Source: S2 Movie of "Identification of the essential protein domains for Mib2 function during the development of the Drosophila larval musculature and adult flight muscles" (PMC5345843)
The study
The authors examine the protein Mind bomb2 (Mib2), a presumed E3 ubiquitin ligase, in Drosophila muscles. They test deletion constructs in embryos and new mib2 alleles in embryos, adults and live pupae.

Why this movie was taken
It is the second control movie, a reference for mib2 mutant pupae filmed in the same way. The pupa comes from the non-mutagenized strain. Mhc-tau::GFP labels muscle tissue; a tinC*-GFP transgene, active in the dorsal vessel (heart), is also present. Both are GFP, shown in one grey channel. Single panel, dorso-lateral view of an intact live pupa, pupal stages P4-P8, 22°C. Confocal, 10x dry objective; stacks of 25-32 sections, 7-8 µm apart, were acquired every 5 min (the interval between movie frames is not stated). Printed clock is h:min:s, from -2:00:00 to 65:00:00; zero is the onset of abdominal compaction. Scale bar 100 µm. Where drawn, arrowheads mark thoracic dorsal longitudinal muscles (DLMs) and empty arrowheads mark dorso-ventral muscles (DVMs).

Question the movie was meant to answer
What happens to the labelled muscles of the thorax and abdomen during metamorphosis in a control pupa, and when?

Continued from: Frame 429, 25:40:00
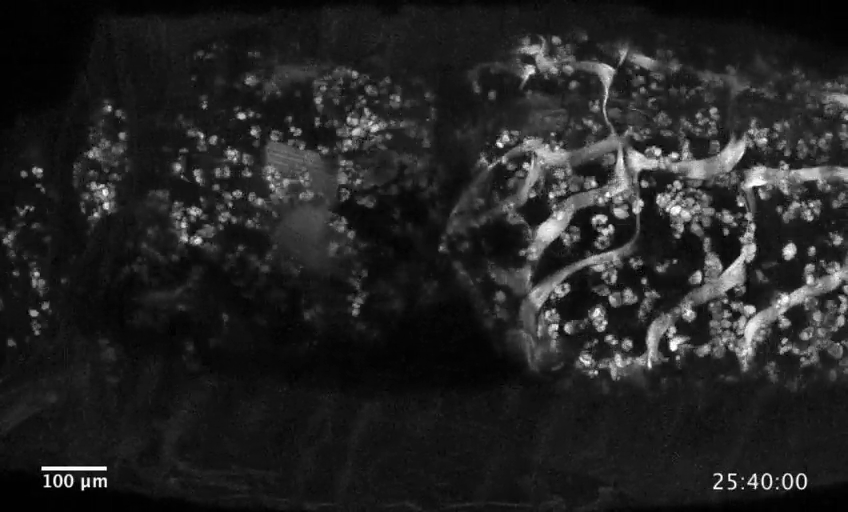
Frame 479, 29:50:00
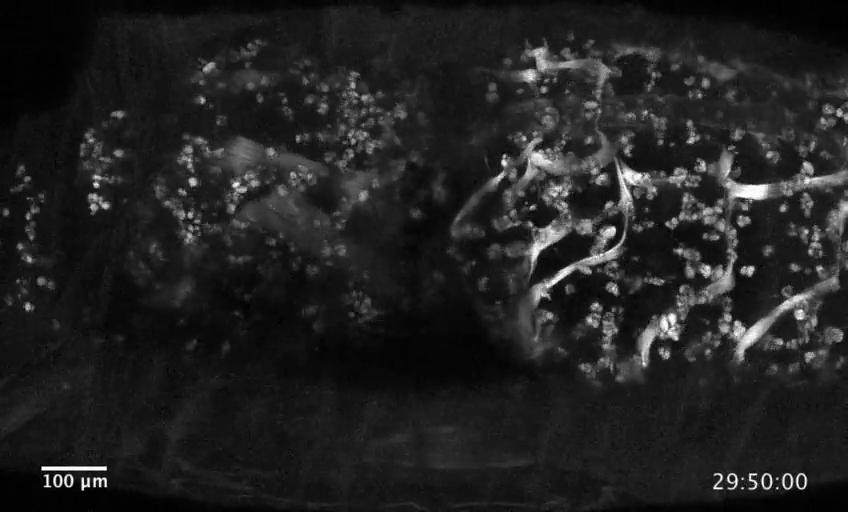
The flight muscles switch from compaction to lengthening, while some persistent abdominal fibres become discontinuous in the middle. The labelled DLM band draws out from about 105 to at least 150 µm, mostly by about 27:00, and its rear end becomes tapered and faint. In other work, DLMs re-elongate after compaction as tendon extensions shrink and sarcomeres are added [PMC6005683]; neither is resolved here. The neighbouring rounded body also elongates into an oblique streak, so it was not simply a DVM seen end-on, and its identity stays open. Faint elongated signal begins to rise ventrally from about 28:00, possibly the first leg muscles to switch on the reporter.

In the abdomen, a longitudinal fibre near the midline thins at its middle by 27:00, and by 29:50 mostly spheres lie between its tapered ends. The oblique fibre nearer the flank likewise loses continuity, leaving a club and a tapered end. The ends stay at the segment borders and do not recoil. This can be late histolysis, extreme atrophy, or a middle part that has sunk below the imaged depth. In the study's other control pupa, a similar gap opens in such a fibre at about 32 h and closes again by about 45 h, so gaps alone do not show death. Neighbouring fibres bathed in the same hemolymph stay smooth, anchored and strongly Mhc-tau::GFP-positive.

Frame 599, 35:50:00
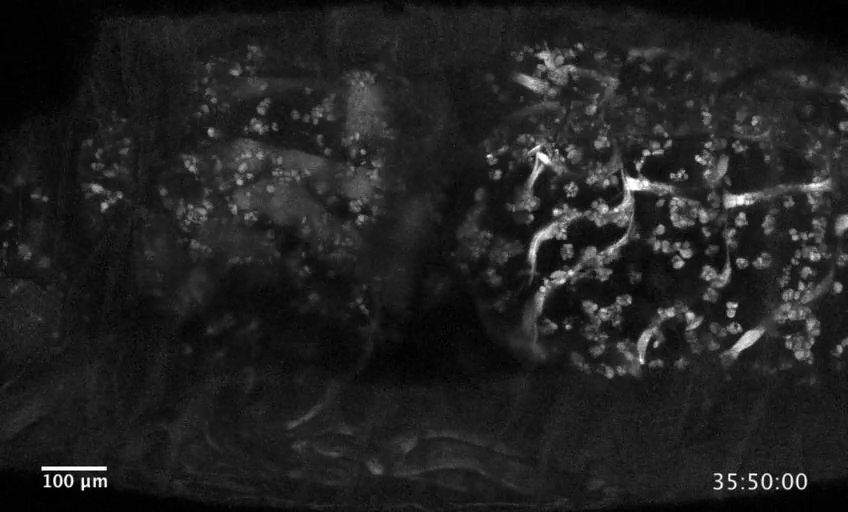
The flight muscles keep lengthening while more of the persistent abdominal fibres thin, break up or leave view. The labelled DLM extends rearward to about 200 µm and becomes broader and more even, consistent with the fibre growth and sarcomere addition known at this stage. The opposite-side DLM also becomes clearer, and the movie labels the oblique neighbour a DVM, settling its identity. Ventrally, the elongated signal grows until about 33:00 and resolves into slender curved fibres; they are probably developing leg muscles gaining Mhc reporter activity.

In the front abdomen, the foremost curved fibre thins by 33:10 and is no longer seen by 34:50, so it has either been lost or left the imaged depth. Neighbouring oblique fibres become coated with spheres by 34:50 yet remain continuous, and a flank fibre retains a smooth stub beside a beaded, eroded stretch. This pattern would fit blood cells attacking or clearing weakened muscle, but spheres could also merely settle on thin, atrophying fibres. Several spheres stay ringed around a dark centre, perhaps clinging to an unlabelled fat-body cell. The heart label confirms the dim midline band as the dorsal vessel.

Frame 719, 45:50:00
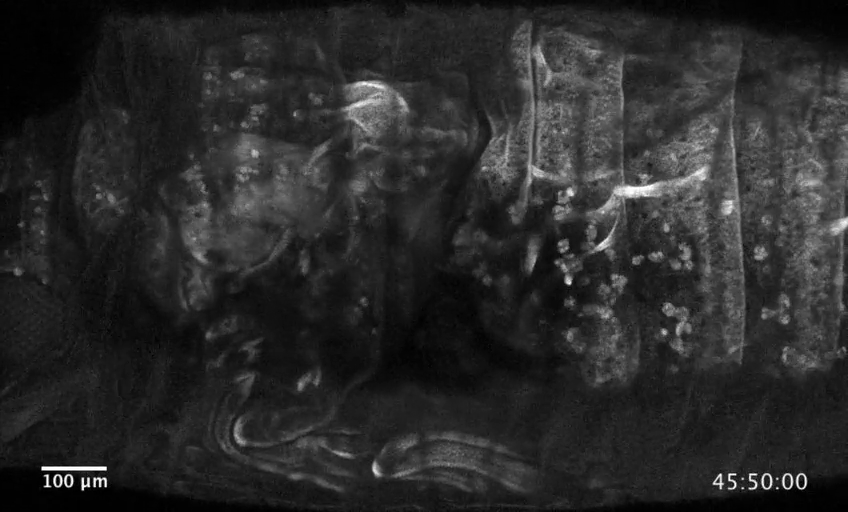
The pupa shifts from dismantling larval muscle to building adult structures. Leg muscles gain Mhc-tau::GFP sharply between 37:30 and 40:50 and become long parallel fibres bent within the legs, as expected if the Mhc promoter becomes more active. A dome of signal sharpens at the rear dorsal thorax, perhaps scutellar muscle. In the abdomen, lines appear at the segment borders from 39:10, and a finely mottled, partly streaked sheet spreads from the front dorsal side after 42:30. It is probably adult epidermis, possibly with thin adult muscles beneath. Legs, dome and sheet brighten one after another within about 8 h while the flight muscles gain little, so clearer optical access to superficial tissue may contribute as well. Body contours become clearer around the DLM, but its own growth is no longer measurable.

One longitudinal abdominal fibre regains continuity by about 42:00, showing that its earlier gap was not death. The fibre behind it fell to a stub by 37:30. Both front oblique fibres show only their ends by 45:50, and flank stubs shrink; whether these are eroded, atrophied or hidden stays open. Spheres thin out even where no sheet covers them, so debris clearance is probably real.

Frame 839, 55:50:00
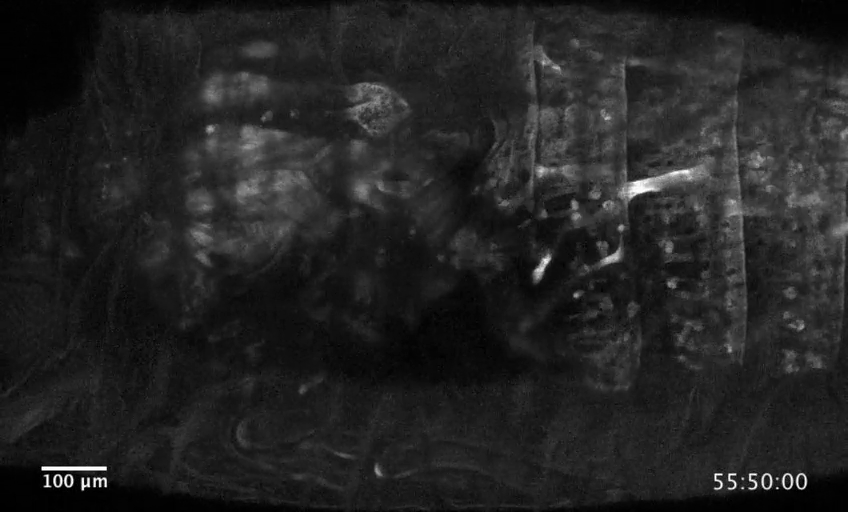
The abdomen now begins to show adult muscles. Between about 49:10 and 52:30, rows of thin parallel fibres become visible along the body axis in the dorsolateral part of several segments, and by 55:50 they are clear, roughly 20-30 µm apart. Their repeated pattern fits adult dorsal muscles, which elsewhere fuse from myoblasts much earlier and first show myosin shortly before 50 h after puparium formation [PMC5399620], close to this stage once the cooler temperature is allowed for. Rising Mhc-tau::GFP and fewer overlying spheres could both reveal them now. The mottled sheet fades beforehand, so it was probably not these muscles.

One larval oblique fibre stays thick, strongly labelled and anchored at a segment border, while the fibre joining it from in front shows only its two ends. Both ends keep their places, so it may be thin or hidden in the middle instead of lost. Smaller stubs remain.

In the thorax, flight muscles become stronger, broad blocks with lengthwise streaks from 50:50, as expected while myofibrils thicken. Leg muscles dim together with the dome and the abdominal sheet, so a shared cause such as depth or a less transparent cuticle is likelier than loss of muscle. The thoracic dome becomes net-like, which weakens my scutellar-muscle guess and favours epidermis or other tissue.

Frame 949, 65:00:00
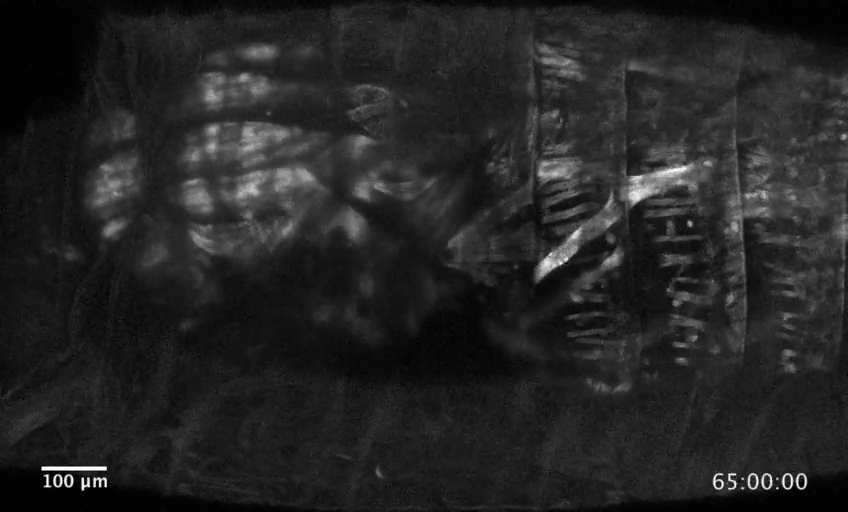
The pupa fills in its adult musculature, and a larval fibre seen only as two ends proves to have persisted. In the front abdomen, the middle of that oblique fibre is missing until 59:00; by 60:20 it is continuous, then strengthens, linking to the surviving fibre behind. In other work at the same temperature, dorsal internal obliques shrink to about a third of their diameter by some 50 h after head eversion and then regrow [PMC4785973], and they degenerate within a day after eclosion [PMC4855724]. Regrowth fits the later strengthening, but a return within about 80 minutes is faster than that growth, so the middle probably also rose back into the imaged depth.

Adult dorsal muscles gain contrast from 57:20 to 60:20 and again by 65:00, forming rows of short parallel fibres that repeat between fixed segment borders. Stronger Mhc reporter activity probably contributes, helped by disappearing spheres, a sign that debris clearance is nearly finished.

Flight muscles strengthen steadily, and from 59:00 a streaked block emerges ahead of them, perhaps their front ends or separate muscles. Known myofibril growth fits. Leg muscles fade further while other muscles gain signal, so obscured depth remains likelier than loss.

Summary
Metamorphosis breaks down most larval muscles, spares a few, and builds adult ones. At -2:00 anchored larval sheets still span the dorsal abdomen, while lateral muscles already look lumpy. The sheets shorten in repeated small pulls, then around 0:00-0:50 the body shifts abruptly backward, rolls, and the abdomen becomes compact, probably driven by muscles that are still attached. Histolysis then proceeds in sequence: flank muscles break up by 3:50, and the blocky row near the midline from about 6:00 to 17:20. Lobed GFP-positive spheres, which are sarcolytes or blood cells carrying them, fill the hemolymph and largely disappear by 65:00. A lattice of persistent oblique fibres remains and thins; several show gaps, and at least two of these become continuous again.

In the thorax, three larval templates persist, lengthen until about 8:30 and dim. The DLM then shortens (about 250 to 105 µm, from about 10:30 to 25:40 and fastest after 17:00), lengthens to about 200 µm by 35:50, and strengthens from 50:50. Leg muscles gain signal weakly from about 28:00 and sharply at 37:30-40:50. Adult dorsal abdominal muscles appear from about 49-52 h, consistent with the Mhc promoter switching on in new fibres.

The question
The movie answers it partly: the sequence is clear, cellular mechanisms are not. Most larval abdominal muscles are removed between about 0 and 17 h (compare -2:00 and 10:30). Persistent fibres stand out by 17:20 and thin by 29:50; some leave view, but at least two linked ones are strong and continuous at 65:00, beside rows of new adult muscles. DLM templates stand out at 0:20, dim by 14:40, are compact by 25:40, and lengthen by 35:50 into strong blocks by 65:00. A DVM is identifiable by 35:50. This gives the reference for the study's mib2 mutants, whose templates are reported to disintegrate at about 14-18 h or 28-35 h, when the control DLM is compacting or re-elongating. Template splitting, myoblast fusion and sarcomeres are not resolved, and changing depth limits judgments of individual fibre loss.

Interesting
1. Larval muscles sharing one hemolymph die hours apart, or not at all. Ecdysone receptor signalling is known to trigger death of the external obliques within each muscle [PMC4855724], so timing may be set by how each muscle responds, or by its attachments. The order is fairly certain, the cause of the delays is not. Blocking the receptor in single late muscles, and separately severing attachments by laser, would test this.

2. Persistent fibres lose their middle for hours while both ends stay in place, then become continuous again: a longitudinal one by about 42:00, a front oblique one at about 60:00. The study's other control pupa shows the same. They may thin strongly and regrow, or sink below the imaged depth and return; death is unlikely for these, and I have low to moderate confidence between the other two. Full-depth volumes with a nuclear marker, plus autophagy reporters, would separate them.

3. Long fine strands run along the segment borders at about 17-30 h and link the ends of persistent fibres, one even spanning the dorsal midline. They may be attachments drawn out under tension, which could help fibres keep their position. The strands are clear, tension is a guess. Labelling tendon cells and integrin, then cutting strands and measuring recoil, would test it; mib2 mutants could show whether they depend on Mib2.

